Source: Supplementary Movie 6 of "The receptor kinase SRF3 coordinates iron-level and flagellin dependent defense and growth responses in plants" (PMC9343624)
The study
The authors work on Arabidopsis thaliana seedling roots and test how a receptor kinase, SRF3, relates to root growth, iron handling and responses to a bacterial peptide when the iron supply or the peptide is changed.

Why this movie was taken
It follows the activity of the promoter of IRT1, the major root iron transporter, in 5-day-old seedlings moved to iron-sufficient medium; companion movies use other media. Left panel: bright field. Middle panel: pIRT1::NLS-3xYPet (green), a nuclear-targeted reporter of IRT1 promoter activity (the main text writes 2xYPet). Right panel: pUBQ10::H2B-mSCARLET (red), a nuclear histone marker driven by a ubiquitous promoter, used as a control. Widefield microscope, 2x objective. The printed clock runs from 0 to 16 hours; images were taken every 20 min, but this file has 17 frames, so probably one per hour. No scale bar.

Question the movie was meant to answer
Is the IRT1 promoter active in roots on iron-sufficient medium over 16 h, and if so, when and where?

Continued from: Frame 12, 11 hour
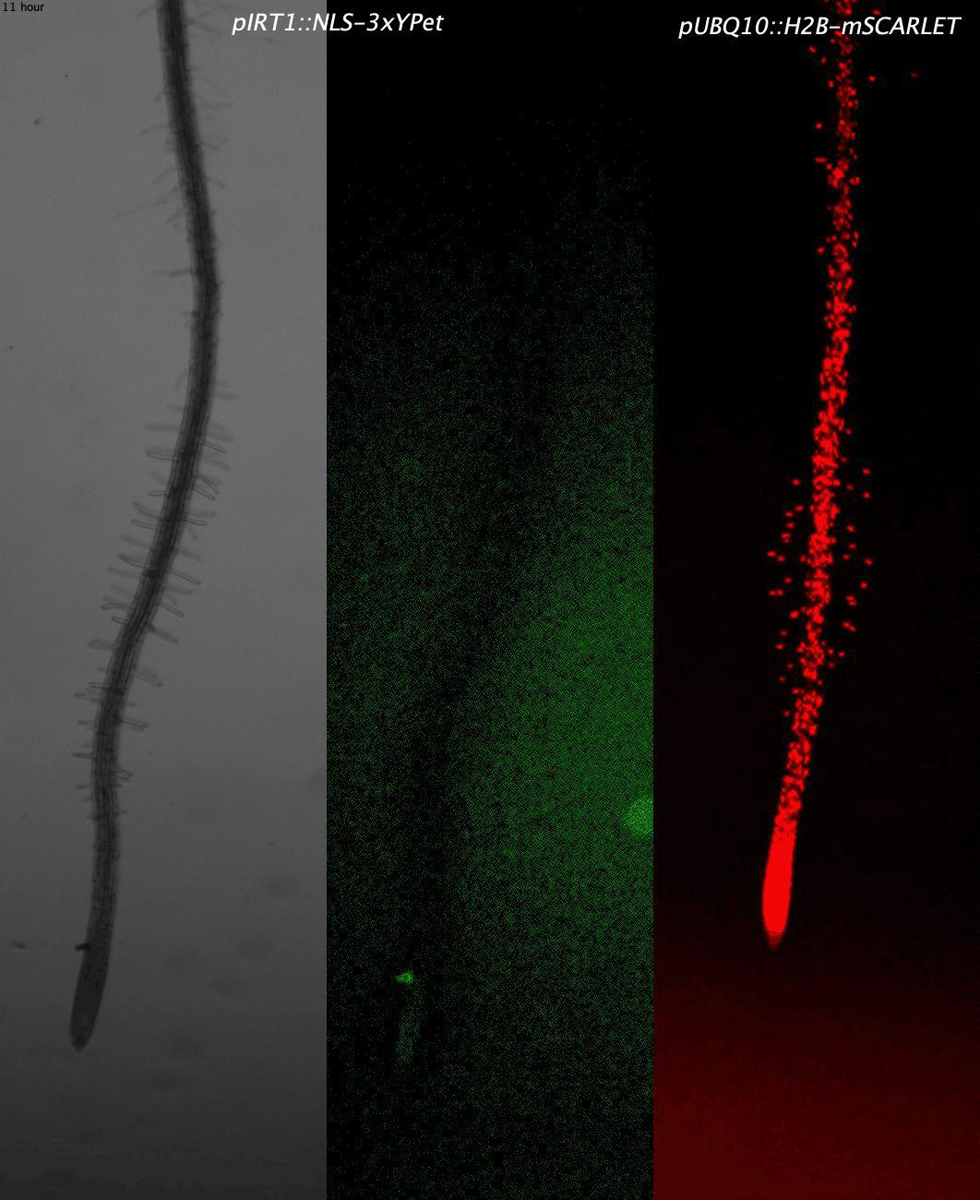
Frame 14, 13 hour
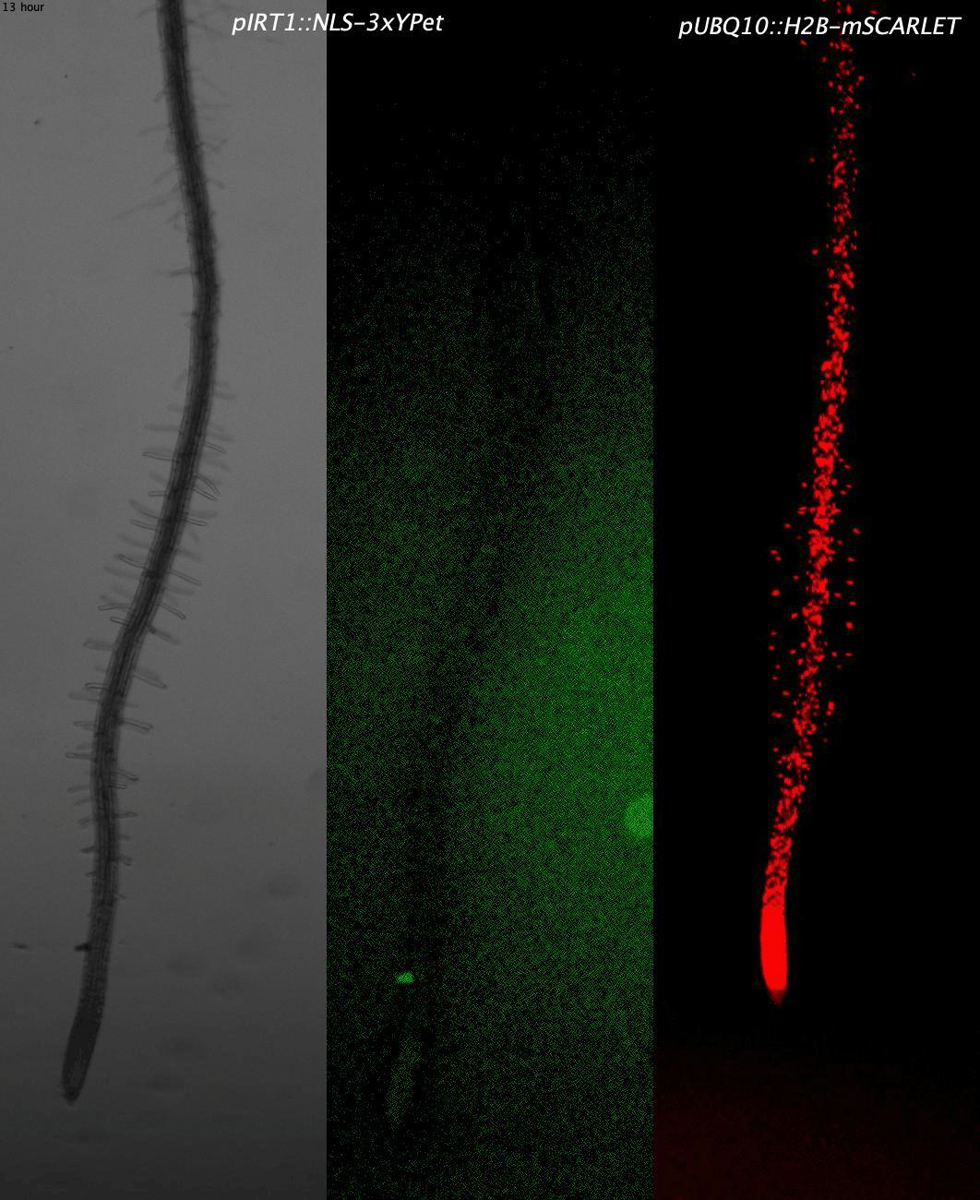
The root keeps extending while its hair cells mature in sequence. New H2B-mSCARLET nuclei step off the flank nearer the meristem, and bright-field hairs appear closer to the tip. In the older part of this zone, more of the outermost nuclei now lie nearer the root than at 11 hours, on both sides. This supports nuclei drifting back once hair growth ends, though hair outlines are not visible in that channel.

Both tips gain a little under two root widths over these two hours. For the bright-field root that is about half its early rate, so its slowing continues; the H2B root has slowed less. The solid block of meristem nuclei shortens from its shootward end and resolves into separate dots. Cells there may be entering elongation faster than division replaces them, but the channel also dims by 13 hours, so a smaller meristem is not established.

The IRT1 promoter still marks no nuclei in the haired epidermis. The faint meristem glow simply moves with the tip, so sustained repression by sufficient iron remains the likeliest reading.

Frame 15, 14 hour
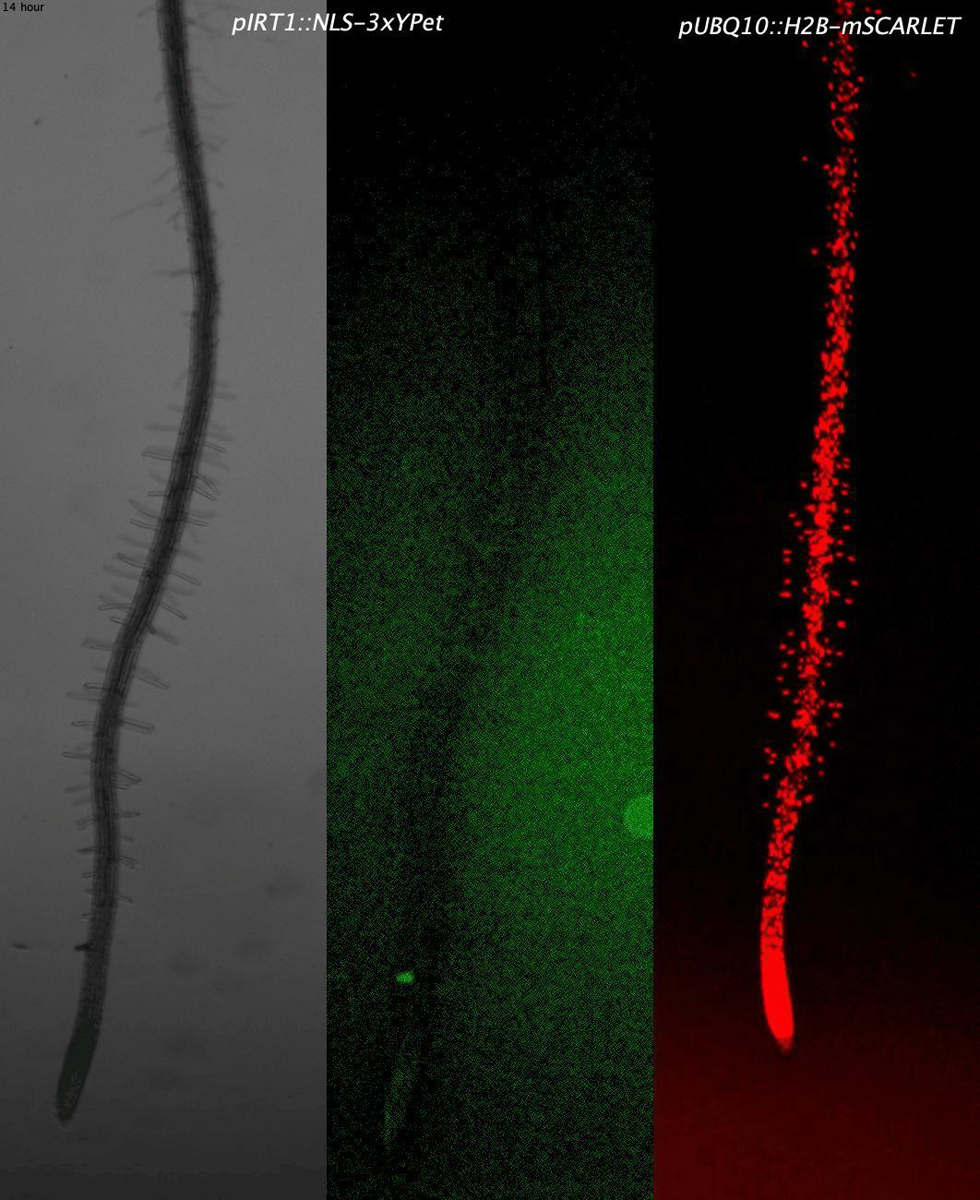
The root whose nuclei carry H2B-mSCARLET now steers as it grows: its meristem tilts over a shallow bend in the elongating cells behind it. One flank has probably lengthened more than the other, through auxin-guided gravitropism or ordinary side-to-side waving. It advances nearly two root widths, more than its usual gain of about one per hour, which may reflect uneven frame spacing as much as a burst of growth. The bright-field root gains less than one, slower than before.

Hair cells continue their sequence, with fresh nuclei leaving both flanks nearer the meristem and several older outer nuclei again lying closer to the root. The solid block of meristem nuclei regains some length as the channel brightens, so its shortening at 13 hours was probably partly an exposure effect.

The IRT1 promoter still lights no nuclei. The faint tip glow follows the bright-field root rather than the H2B root, so the H2B signal does not report on these cells; the reporter root's own growth is what shows it alive, and repression by sufficient iron still fits.

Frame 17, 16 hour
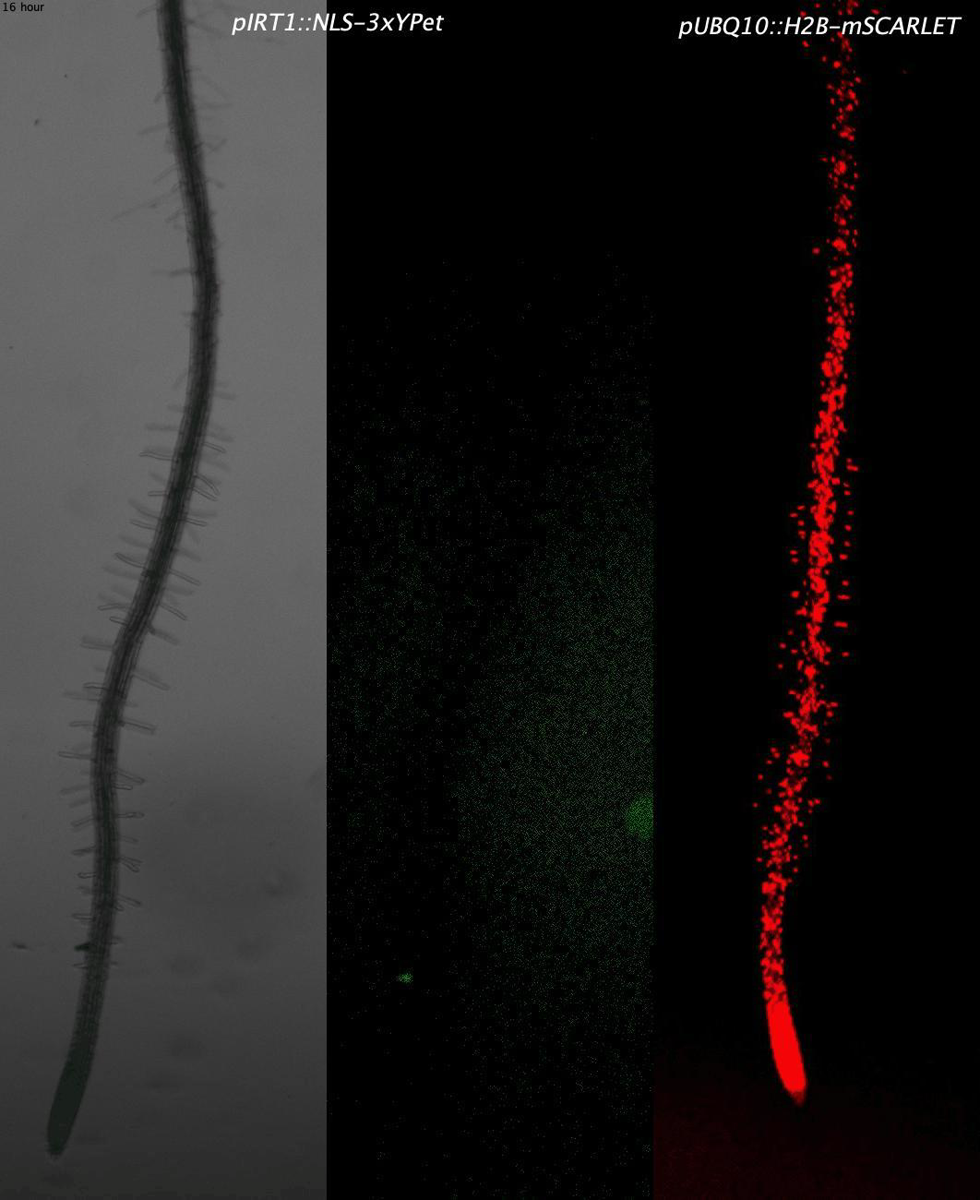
The root ends the 16 hours still growing, but more slowly. The bright-field tip gains only about one root width in two hours, against roughly three through the first 8 hours. Its cells are probably elongating less, although the cause is not visible. The H2B-mSCARLET root gains about one and a half widths, also its slowest interval, and its meristem tilts further, bending opposite to the bright-field root, which strengthens the view that these are different seedlings. Its hair cells continue their sequence: more nuclei step off the flank nearer the meristem, while older ones settle close to it.

The IRT1 promoter has marked no nuclei at any hour, including in epidermis that matured and grew hairs during the movie. The faint meristem glow disappears by 16 hours as medium and speck dim together, so this is not transcriptional shut-off. The low-iron companion shows that the same reporter can be seen when it responds: by 16 hours dozens of epidermal nuclei there stand far above background, from the older hairs down to about 13 root widths behind the tip. The matching tissue here stays dark, so sustained repression by sufficient iron is the likeliest explanation, although weak expression is not excluded.

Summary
The root lengthens as meristem cells divide and their daughters elongate, pushing the tip forward before the epidermis matures and grows hairs. The bright-field root advances about one and a half root widths per hour for 8 hours, then slows steadily to about half a width per hour by 14–16 hours. The H2B-mSCARLET root changes pace less, though its last two hours are also its slowest, and it bends the other way at the end, so it is probably a different seedling.

New bright-field hairs appear from about 3 hours, roughly seven root widths behind the tip, and form progressively nearer it as it advances. H2B-mSCARLET nuclei leave the flank from 5 hours and the farthest reach about one root width beyond it. From 8–11 hours the oldest begin to lie closer to the root, and most do by 16 hours, probably because their hairs have stopped growing.

IRT1 promoter activity is not detected in any of this tissue. From other work, adequate iron keeps FIT-dependent IRT1 transcription low, which limits uptake of iron and of other metals that IRT1 carries. The movie fits that control but does not show FIT, iron or transport.

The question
I detect no IRT1 promoter activity from 0 to 16 hours on iron-sufficient medium, so there is no "when" or "where" to report. No reporter nucleus appears on the root at any hour. The companion movies show what a response looks like. On low iron, the first nucleus appears at about 4 hours far up the root among older hairs; several are lit by 8 hours and about 75 by 16 hours, reaching to about 13 root widths behind the tip. With flg22, nuclei light from 12 hours, in a similar position. The response zone is therefore epidermis whose hairs are already some hours old, not the newest hairs, and here that tissue stays dark to the end.

The diffuse meristem glow rises and falls with medium and debris, and appears in both companions before induction. Autofluorescence and exposure or display changes explain it better than transcription.

Weak expression remains possible at this magnification, and other work found some IRT1 promoter activity in root epidermis even with iron supplied (PMC10152663). Exposure may differ between movies, the nuclear control probably belongs to another seedling, and one seedling cannot establish a general rule.

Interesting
1. A stretch of root with few or short hairs separates the old hair zone from the new one. In both roots here it covers tissue at or just before hair outgrowth at clock 0, so cells about to form hairs at transfer may have skipped or stunted them. A bare stretch also appears in the low-iron and flg22 bright-field roots, which points to handling rather than iron; confidence is moderate. Untransferred seedlings with hair counts would test this.

2. Older hair nuclei return toward the root between about 8 and 16 hours. This could mark the end of hair growth; I am fairly sure of the shift, less sure of its cause. Hairs turning out of view could look similar. Confocal tracking of nuclei and hair tips together, with actin disruption, would separate these.

3. The bright-field root slows to about a third of its early rate. The low-iron root also slows, to a little over half, and the flg22 root slows in its second half, so iron sufficiency alone is unlikely to be the cause. Light exposure, local medium or seedling variation could contribute. Replicate roots imaged at different intervals, with cell lengths and meristem size measured, would show whether elongation or division falls.

